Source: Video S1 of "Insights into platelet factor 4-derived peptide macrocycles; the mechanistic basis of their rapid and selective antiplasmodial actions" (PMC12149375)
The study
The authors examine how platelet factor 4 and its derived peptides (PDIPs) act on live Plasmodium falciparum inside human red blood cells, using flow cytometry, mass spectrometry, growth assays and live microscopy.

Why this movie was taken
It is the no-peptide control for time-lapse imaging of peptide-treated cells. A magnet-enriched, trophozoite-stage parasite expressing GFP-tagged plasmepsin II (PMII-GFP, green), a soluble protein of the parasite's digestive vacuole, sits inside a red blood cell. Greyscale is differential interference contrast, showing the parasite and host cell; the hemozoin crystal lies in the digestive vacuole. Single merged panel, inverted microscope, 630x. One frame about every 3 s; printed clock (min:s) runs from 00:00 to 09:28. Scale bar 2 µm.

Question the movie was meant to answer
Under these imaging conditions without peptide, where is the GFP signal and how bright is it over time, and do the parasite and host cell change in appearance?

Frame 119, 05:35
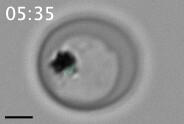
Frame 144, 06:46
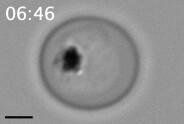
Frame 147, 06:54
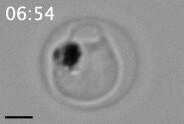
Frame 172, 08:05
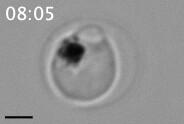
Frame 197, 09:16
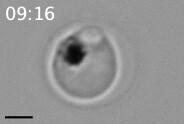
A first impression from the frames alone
The peptide-free host red cell empties within about ten seconds while the parasite stays bounded. At 06:43 the host cytosol is still dense. At 06:46 it nearly matches the parasite, and by 06:54 the host is a faint ghost of about the same diameter. The parasite then shows a continuous, sharp outline. Loss of haemoglobin through membrane holes fits this better than defocus, because the crystals and host outline stay distinct. The background does not predict lysis in a no-peptide control. Photo-oxidative or osmotic fragility is an inferred cause; one cell cannot show how common it is. If it is common under this illumination, host lysis cannot be read as a peptide effect.

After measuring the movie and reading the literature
One untreated host red cell empties during imaging
In the only control movie without peptide, the one red blood cell filmed, which holds a malaria parasite, suddenly loses its dark contents within about ten to fifteen seconds and becomes a faint ghost around a still-outlined parasite, although the paper calls such cells healthy and describes this one as slightly out of focus.

Three tests that would settle cause and content are missing and cannot be run here: haemoglobin absorbance, dye entry, and a light-dose series with unexposed neighbours. What follows concerns one untreated cell, with one treated cell as comparison.

Until 06:43 the untreated host's cytosol is darker than the medium and the parasite is a pale area within it. From frame 144 the right-hand cytosol climbs from -22 grey levels towards background, with a local time constant of 3.7 s; the top of the cell is slower and stays slightly dark. About 90% of integrated darkness is gone within some 15 s, with constant background. The parasite's right edge stays in place while its contrast falls and inverts.

Inversion at a fixed edge fits surroundings that drop from denser to thinner than the parasite, as when haemoglobin leaves. Defocus alone fits poorly: in MOESM4's genuine defocus sharpness falls from 25.7 to 8.3. Some evidence leans the other way. Crystal-region sharpness drops about 9%, the rim changes and the cell shifts slightly in the preceding 45 s, genuine defocus also lowers integrated darkness by about 27%, and no swelling was seen. Haemolysis remains about 93% likely, perhaps with a small focus change.

In the PDIP-3 movie the host empties at 01:44-01:49 with crystal sharpness unchanged. GFP fills the parasite from frame 54, about 133 s later. MOESM4 cannot be tested, since its host lacks dark cytosol from frame 1. So 2 of 2 movies that begin with a filled host show it empty, one of them without peptide. Movies are chosen examples and give no rate.

Figure 4 shows both ghosts, but the paper describes the control as slightly out of focus, with undamaged membranes, and reports intact host membranes after peptide. No host-lysis count was found in the passages, figures or supplement read. The vacuole result is untouched: 0% destroyed in 87 untreated parasites.

Why the host opened is untested. Light is plausible, because GFP had nearly bleached away and infected cells are fragile. But the treated host emptied 14 s into its clip, so light dose alone does not explain both, and peptide or slide stress may differ between them.

Ghosts around parasites, a few even without attack, are published, as is haemolysis within seconds. What is left is local: a lysing control cell that the paper reads as focus. Counting ghosts in the existing treated, untreated and unexposed fields would show whether it matters.

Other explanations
Defocus alone (the paper's caption): about 4%. In genuine defocus (MOESM4, frames 69-81) whole-field sharpness falls from 25.7 to 8.3. Integrated darkness there also falls, by about 27% from frame 61 to 81, so that measure is not immune to focus; the tests that decide are edge inversion at fixed position and the retained sharpness. A small focus change added to lysis remains possible.
Exposure, splice or display change: about 2%. Background is constant, intermediates are graded and no frames are duplicated.
Egress: about 1%. Trophozoite; no daughter cells visible.
Cause of lysis, if real: light or oxidative damage about 55%; slide, osmotic or drying stress about 30%; spontaneous instability or unrecorded peptide exposure about 15% (the figure labels the cell untreated).

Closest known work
Nearest: PMC10659167 (opened). P. falciparum-infected cells become ghosts 'translucent but for the pigment' in DIC, with the parasite vacuole still inside; only a few infected cells did so without NK cells. So ghosts without added attack are already on record. Left as new here: the timing of one such event at 3 s resolution, and that it sits unremarked in this paper's control.
PMC10097772 (opened): uninfected red cells, electroporated, turn to ghosts in about 1.5 s; it cites sudden photohaemolysis. Different trigger, no parasite.
PMC6423018 (opened): intense STED light destroys infected cells through hemozoin. Far stronger light, different damage.
PMC2659444 and PMC2582953 (opened): fragility and premature lysis of infected cells; model and haemoglobin measurements, no lysis movie.

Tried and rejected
Photohaemolysis under ordinary GFP imaging: 4 of 10 searches, no direct match in the open collection. Pre-lysis swelling: area about +1%, not shown. Full-ellipse fit of the ghost rejected after frame 146. MOESM4 host gap: 178 vs 182 background at frame 1, not usable. MOESM3 exponential: the onset stayed at its starting value, so tau 3.8 s is rough and 'same tau' is withdrawn. GFP in the control parasite's cytosol reads 0.0 throughout, but the display may clip weak signal, so a small leak is not excluded. In MOESM3 the host-side GFP excess rises from 0 to about 2-4 after the vacuole bursts, with 0 outside: blur or slight leakage, not resolved.

